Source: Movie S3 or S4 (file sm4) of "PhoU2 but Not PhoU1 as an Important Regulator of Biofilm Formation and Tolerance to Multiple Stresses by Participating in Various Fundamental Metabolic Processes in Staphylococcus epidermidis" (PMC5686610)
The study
The authors delete phoU1 or phoU2, two genes related to the phosphate-transport regulator phoU, in S. epidermidis strain 1457, and test growth, biofilm formation, stress responses and antibiotic tolerance.

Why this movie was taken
It belongs to a set comparing biofilm formation under flow by the parent strain, the two deletion mutants, the phoU2 mutant carrying phoU2 on plasmid pCN51, and the phoU2 mutant carrying empty pCN51. Which strain this file shows is unsure: it has no label and the caption does not say. Bacteria were seeded into a BioFlux 1000 microfluidic channel, left 1 h at 37°C, then tryptic soya broth flowed at 0.15 dyne/cm2. The view is a single grey panel, apparently bright-field with no fluorescent marker; bacteria appear as small dark dots. Images were acquired every 10 min; 97 frames, some repeated. No clock or scale bar is visible in the first and last frames.

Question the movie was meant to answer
How does the bacterial cover of the channel change over time under flow, and how does this compare between strains?

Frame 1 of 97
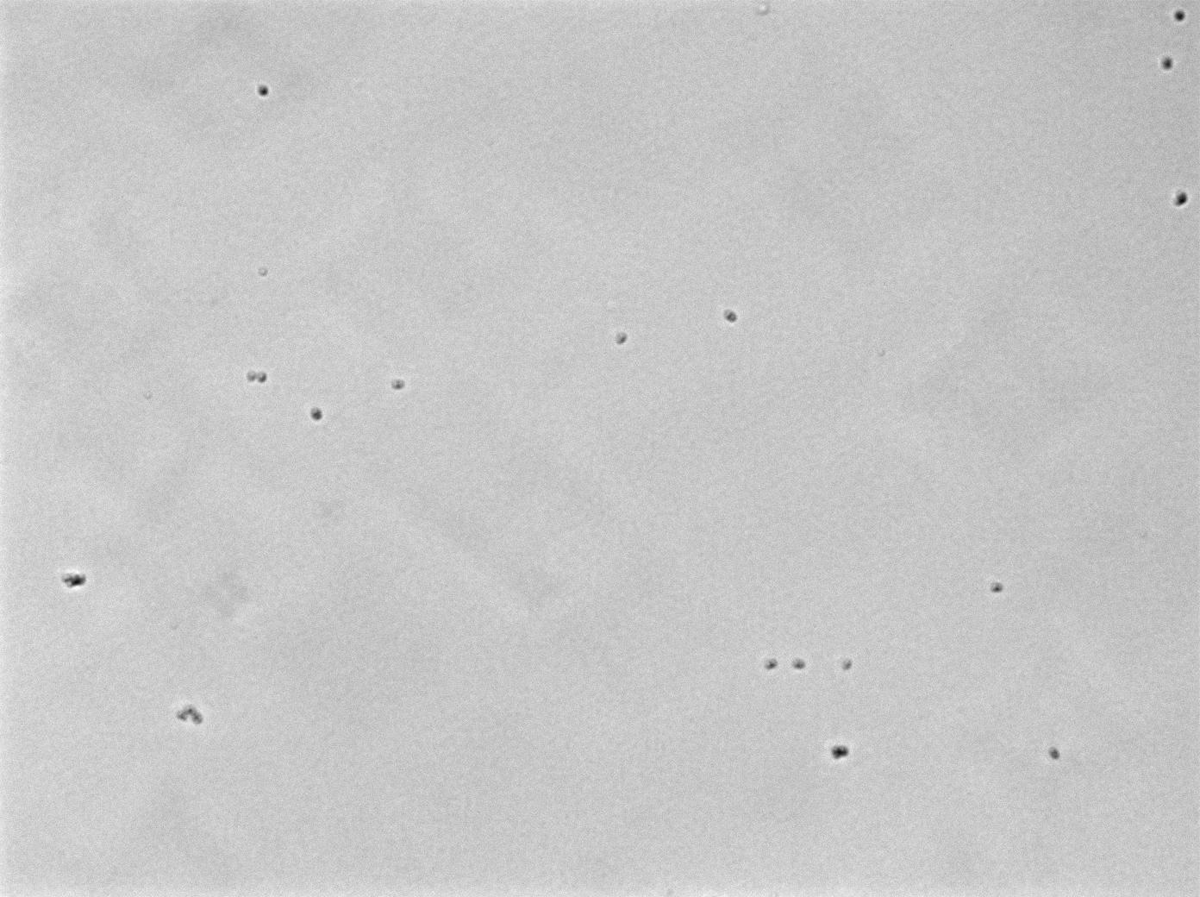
Staphylococcus epidermidis is a non-motile coccus that colonises surfaces by sticking, dividing in place and gluing its daughters together. In this species generally, surface proteins and the autolysin AtlE support first attachment, then the polysaccharide PIA, adhesive proteins such as Aap and extracellular DNA hold cells in a biofilm. Slow nutrient flow feeds the attached cells and pulls on them, so cover at any time reflects attachment and growth minus detachment. In bacteria such as E. coli, PhoU restrains phosphate uptake through the Pst transporter and its two-component regulator. S. epidermidis has two homologs: phoU1 lies with the pst genes, but phoU2 lies in the operon of a different phosphate transporter, Pit [PMC7326077], so the two need not act alike. Losing one can disturb phosphate balance and metabolism, which may change growth or matrix production. The set of movies asks whether losing phoU1 or phoU2 alters this build-up, but this file's strain is not labelled.

The system is now at the founder stage: fewer than twenty single cocci, pairs and small clumps lie scattered over an otherwise bare channel floor. The touching pairs are probably sisters that have not separated after division, and the few clumps probably arrived as aggregates or began dividing during the hour of seeding. No microcolony or matrix layer is visible, though bright-field would not show thin matrix. A single frame cannot tell firmly attached cells from loosely settled ones; persistence under flow will.

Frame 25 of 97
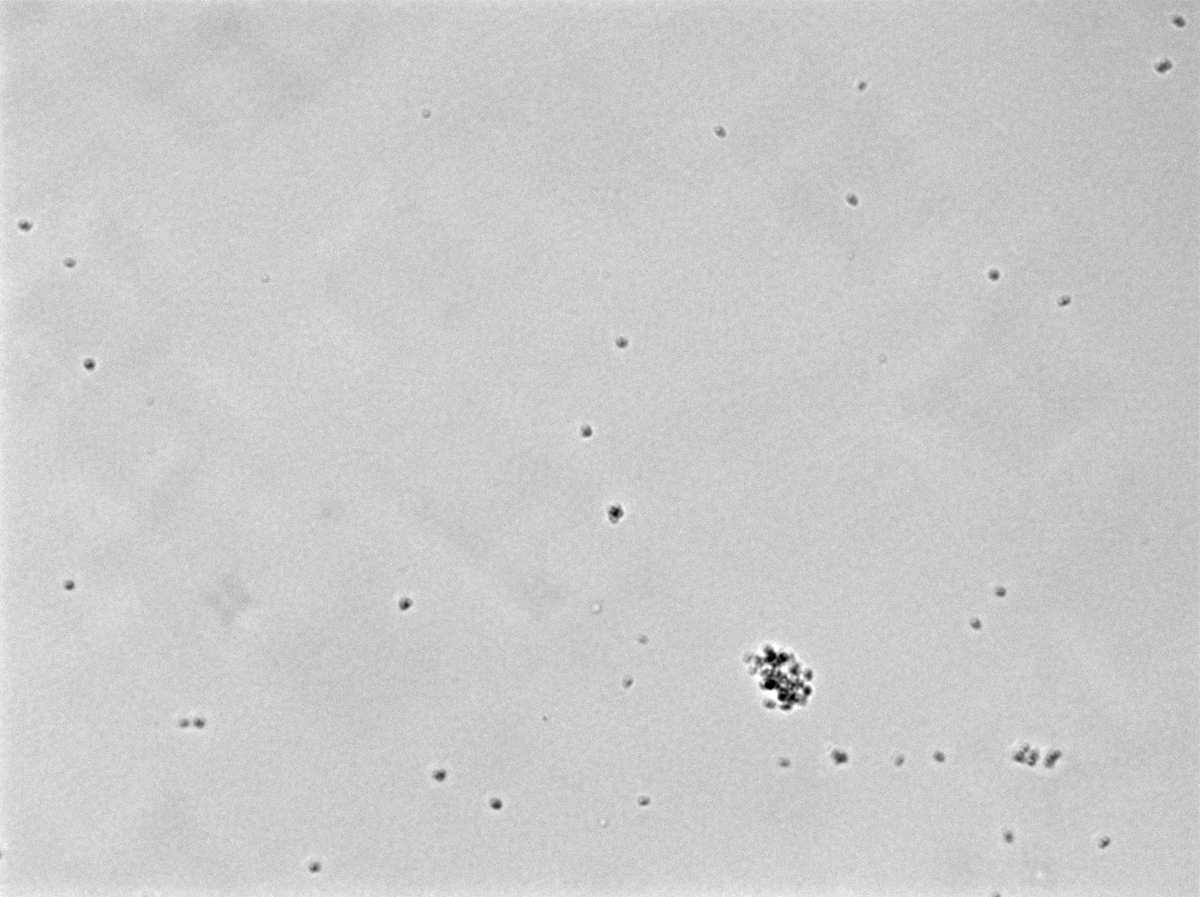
The founders have split into many that divide but lose their progeny and two that keep at least some of them. One of three neighbouring singles stays put while the other two drift off along the floor and vanish, and its descendants build a compact microcolony of roughly 30 or more cocci. That is about five doublings; late in the interval its area doubles about every 45 min if frames are 10 min apart. Its centre creeps sideways as it enlarges, perhaps pushed by flow. A nearby founder holds a short row of about seven cocci, with a few more trailing off along one line, as daughters pulled out by flow would lie.

Elsewhere division does not bring lasting cover: a founding clump tightens and enlarges, then falls to a pair, and the central founder makes a few cells before only one remains. Shear probably removes daughters that are weakly tied to each other or to the floor. Early PIA, Aap or extracellular DNA could explain the retaining colony, but none is visible here.

Late in the interval, many new singles settle across the floor, probably shed from growing cells upstream, so recruitment now adds to local growth.

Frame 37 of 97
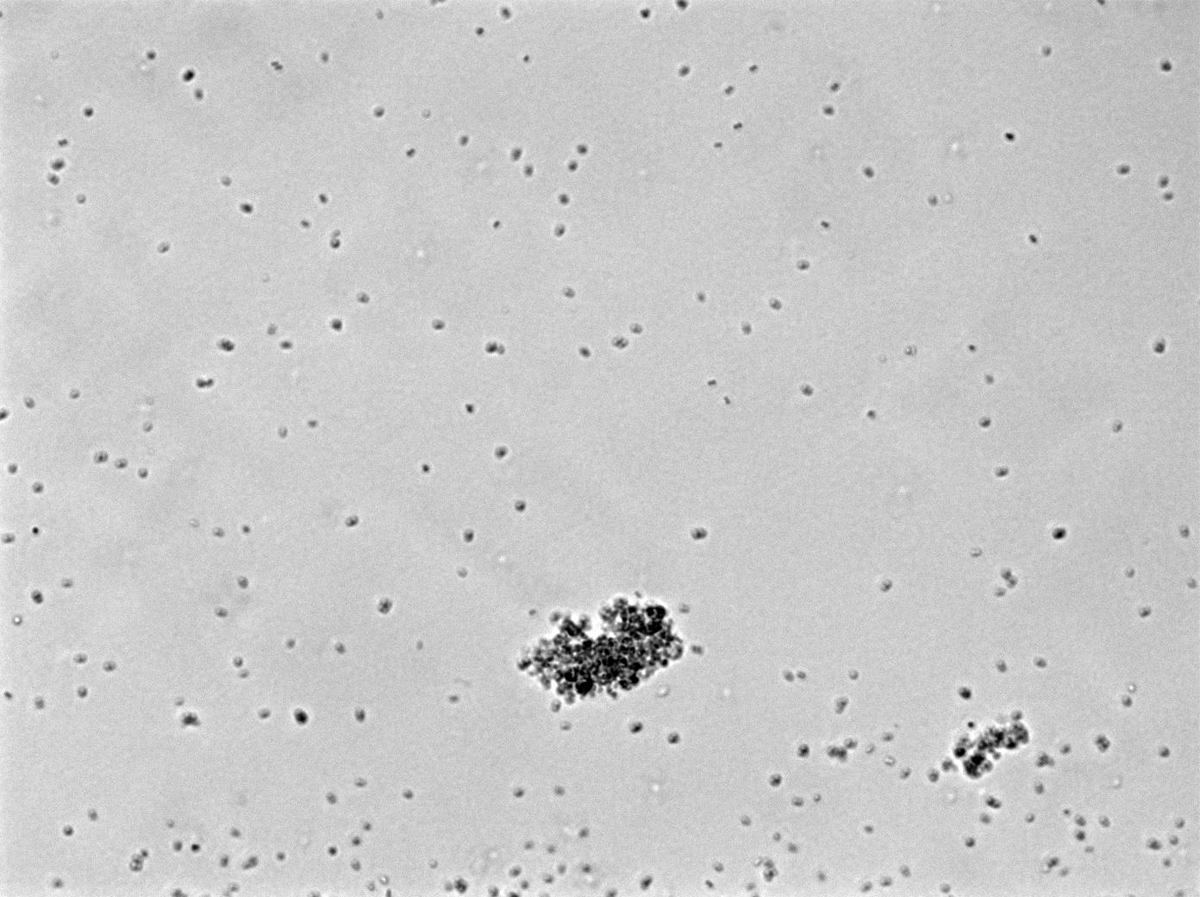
Cover now grows by two routes: retained daughters enlarge two colonies, while a rising stream of cells lands on the open floor. The main microcolony covers roughly four times its earlier area and looks denser inside, so it has doubled at least twice in about two hours and begun stacking. It slides and turns as one body without breaking up, so its cells hold each other more firmly than they hold the floor, as intercellular adhesins such as PIA or Aap could provide, though neither is visible here.

The short row of cocci beside it becomes a second colony of about twenty or more cells and packs tightly late on.

Scattered singles and pairs rise from about fifty to nearly three hundred, fastest in the second half. Few keep their places, so most are probably brief visitors shed upstream, and their number overstates stable attachment.

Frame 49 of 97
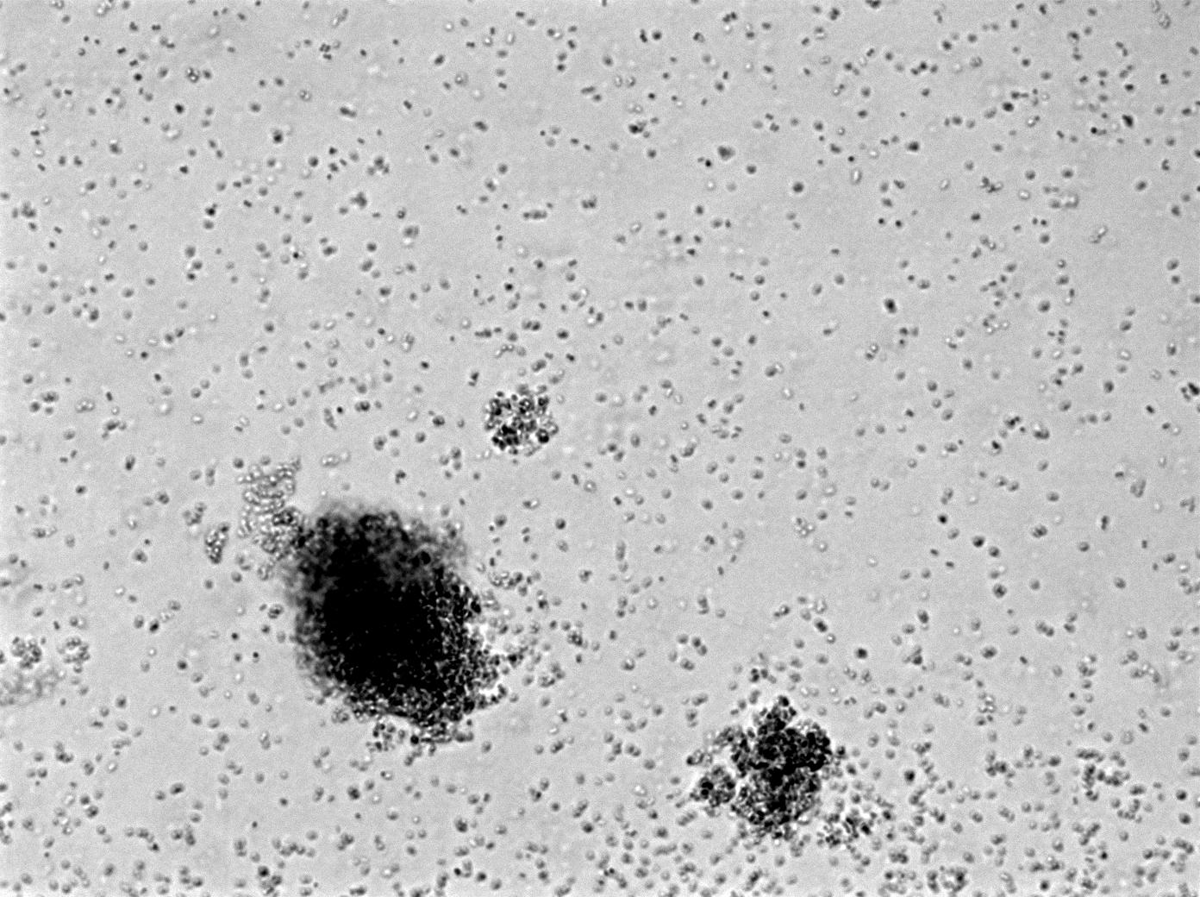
The biofilm is now changing from flat colonies into thick, mobile clumps, while cells from upstream fill the floor between them. The main microcolony first grows steadily, keeping its notched outline, then turns opaque and blurred at the edges as its cells stack above the focal plane. It already covers just over three times its starting area when, in the last interval, it swings round, shifts sideways and becomes a rounded mass about four and a half times that area. This last jump, nearly 40% in about 10 minutes, is too fast for division alone, so it probably rolled or spread, or captured a drifting clump. Shear on a taller colony with weak floor anchorage would explain this. Loose cells fringe it, so its cohesion is not complete.

The second colony also turns, packs and slides, enlarging roughly seven- to eightfold, or about three doublings in two hours, which division alone could supply. A new cluster of a few dozen cocci appears near the main one late, too suddenly to have grown there, so it probably arrived as an aggregate.

Scattered cells rise several-fold, fastest early, then more slowly, suggesting that arrival and loss are nearing balance.

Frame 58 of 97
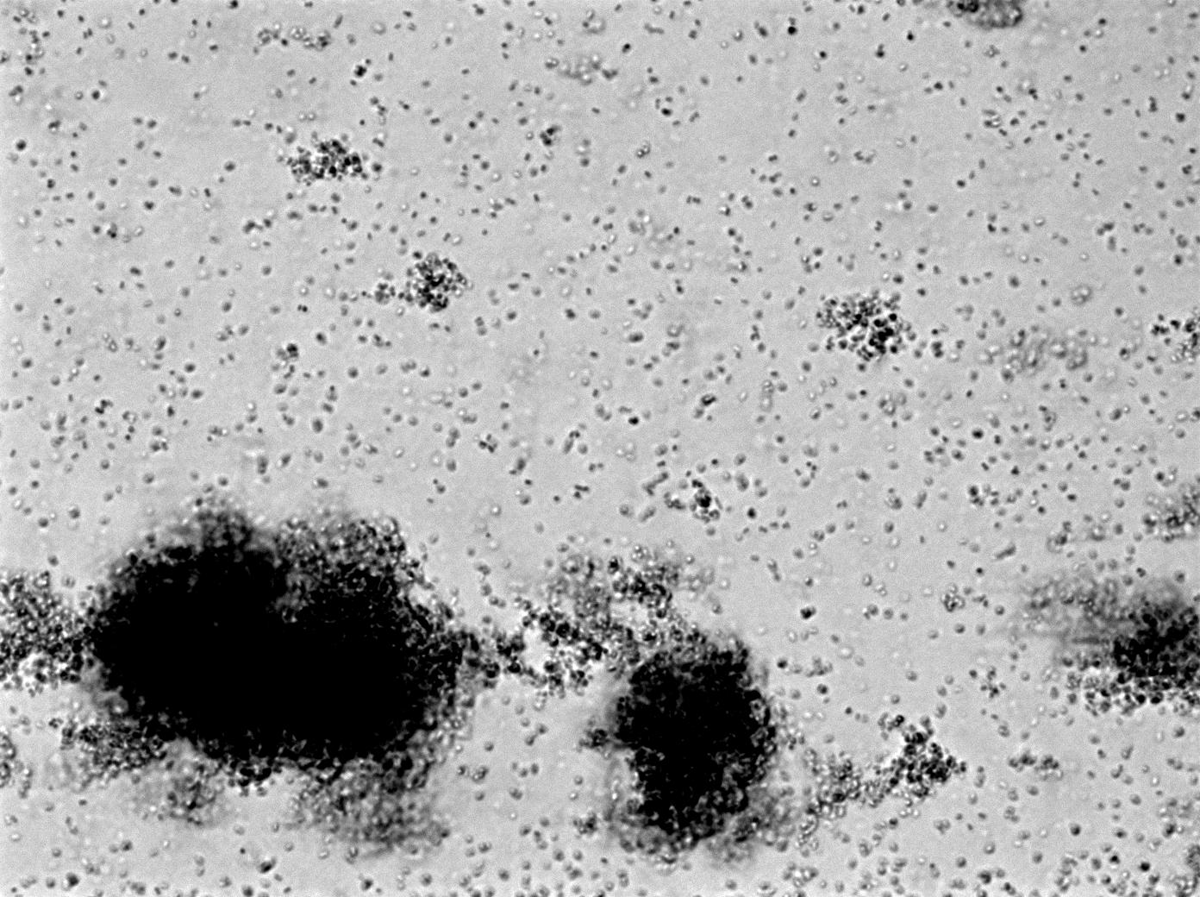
The biofilm is now building thick towers and joining them with loose strands, as growth and capture of drifting cells outpace shear loss. The main colony first stretches along the channel's long axis, then widens steadily, covering nearly three times its earlier area. Because it is opaque, cells added on top go uncounted. The second colony roughly triples and turns opaque. Both creep the same way along the channel, so flow probably runs in that direction. Strings of cocci lie along this axis and, late on, partly bridge the colonies; PIA, Aap or extracellular DNA could hold such strands together, though none is visible.

The suspected aggregate near the main colony vanishes early, either washed away or captured. On the open floor, a few cocci that stay in one place become a cluster of dozens in about 80 minutes, so some visitors now found colonies, probably by division plus capture. Other clusters appear ready-made and slide. A large blurred mass enters from upstream within a few frames, probably a detached clump. Scattered singles on the open floor rise by only about 40%, after a several-fold rise before, and few keep their places, supporting a near balance of arrival and loss.

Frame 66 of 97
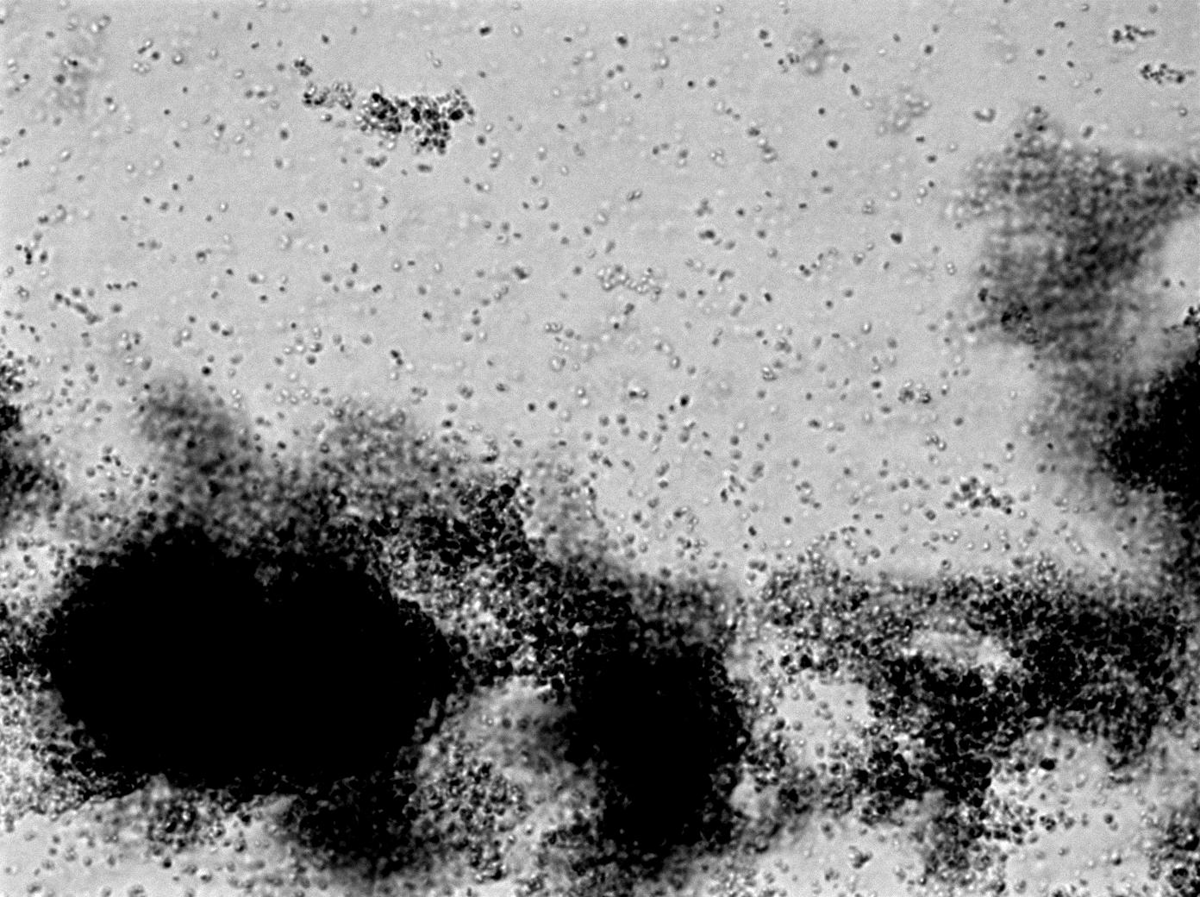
The biofilm has shifted from separate towers to a connected band, built largely by catching drifting aggregates. The clump from upstream gives way almost at once to a loose net of hundreds of cocci reaching the second colony, far too fast for division; it was probably captured on the strands already there. The net then keeps its main gaps while its walls thicken steadily, as division plus further capture would produce. A similar bridge joins the two towers early and fills in. The main tower sends blurred lobes into the open lumen, so cells are probably building above the focal plane. PIA, Aap or extracellular DNA could supply this cohesion, but none is visible.

The open floor does the opposite: its small clusters are lost within about 20 minutes, including the one that had grown in place and was still enlarging, so growth there did not secure anchorage. Later clusters are equally fleeting. Scattered singles hold steady for most of the interval, then fall by about a quarter at the end, so loss may just be overtaking arrival. Large masses appear suddenly, at the downstream edge midway and upstream at the end, suggesting that big pieces are now travelling through the channel.

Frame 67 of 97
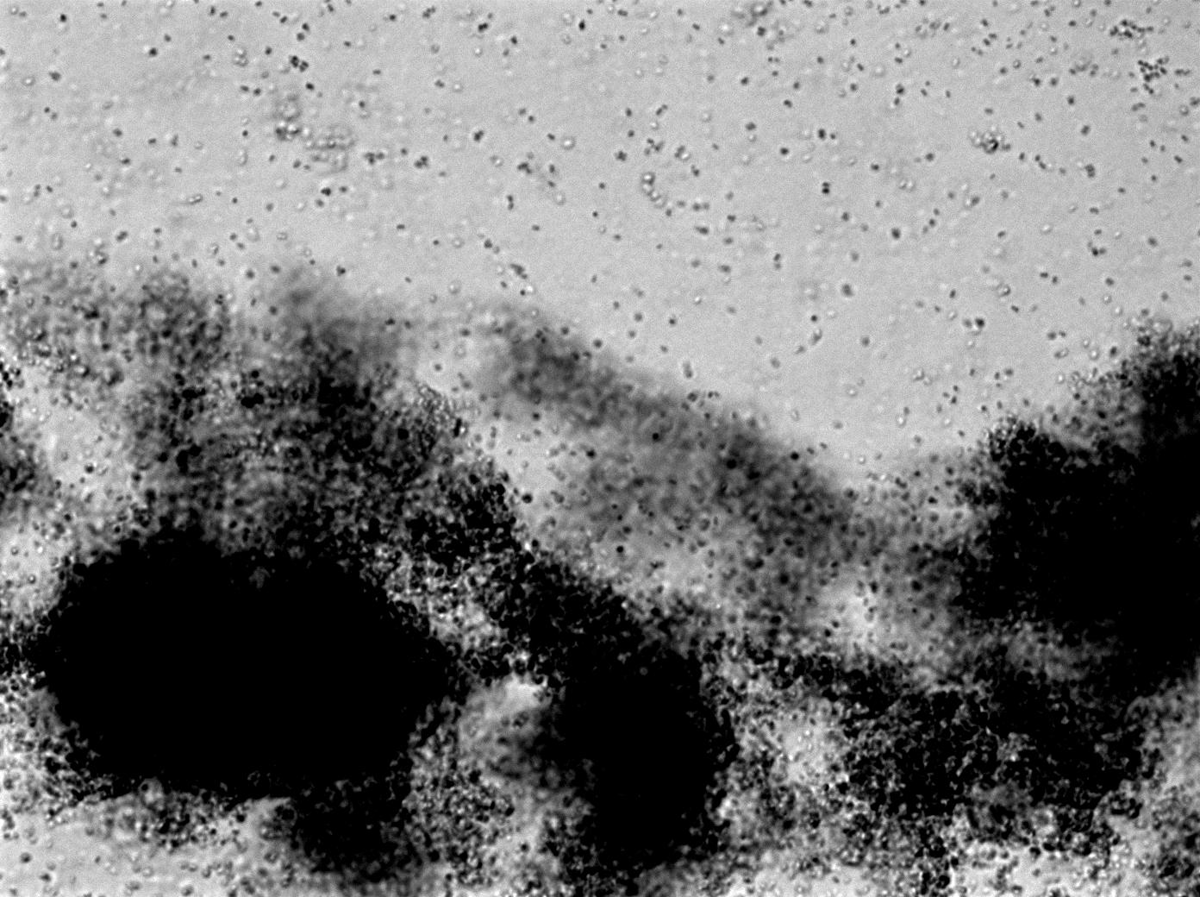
The band thickens abruptly by capturing upstream material. In one interval, probably about 10 minutes and well short of a doubling, dense cover rises from just over a third to nearly half of the view: the large upstream mass moves in, lodges against the net and becomes opaque with a crisp edge of cocci, so part of it now touches or lies near the floor. The blurred lobe that stood above it is gone, probably folded down or carried downstream.

A diffuse veil of cells now spans from this mass past the second tower toward the main one. Sharply focused cocci show through it, so the veil probably hangs in the lumen over cells on the floor, tethered at its ends. The two towers creep only slightly downstream and keep their shapes, acting as anchors that snag passing pieces.

The open floor gains no lasting cover: its largest cluster is gone from its place and few singles keep theirs. In this one event, capture adds to existing biofilm and not to bare floor, as cell-to-cell adhesion stronger than floor adhesion would predict.

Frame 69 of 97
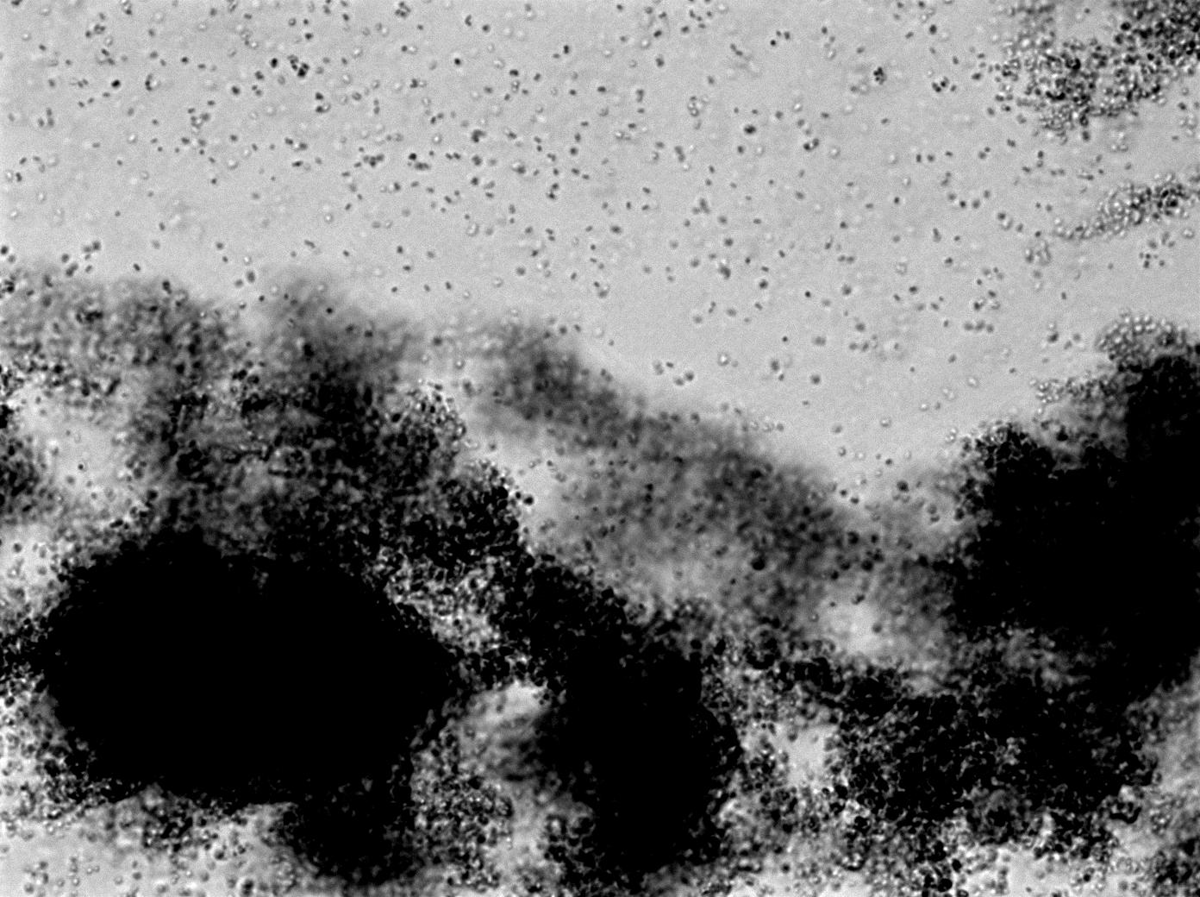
The band has paused after its jump: it holds against the flow while new pieces arrive from upstream. The two towers stay in place; the lodged upstream mass and the veil keep their outlines and settle by only one to two cell widths. The mass was therefore truly captured, and the band now holds together under this shear, probably because it has many cell-to-cell and floor contacts. Growth over some 20 minutes, less than a doubling, would be hard to see in colonies that are already opaque.

Individual cocci seen through the veil change places while its outline persists, so loose cells probably still exchange or pass beneath it.

In the last step only, a loose mesh of well over a hundred cocci and a thin strand appear over the open floor at the upstream edge, and a small cluster caps the lodged mass. That is too sudden for division, so they probably drifted in as aggregates. If the mesh stays, bare floor can also gain cover by transport.

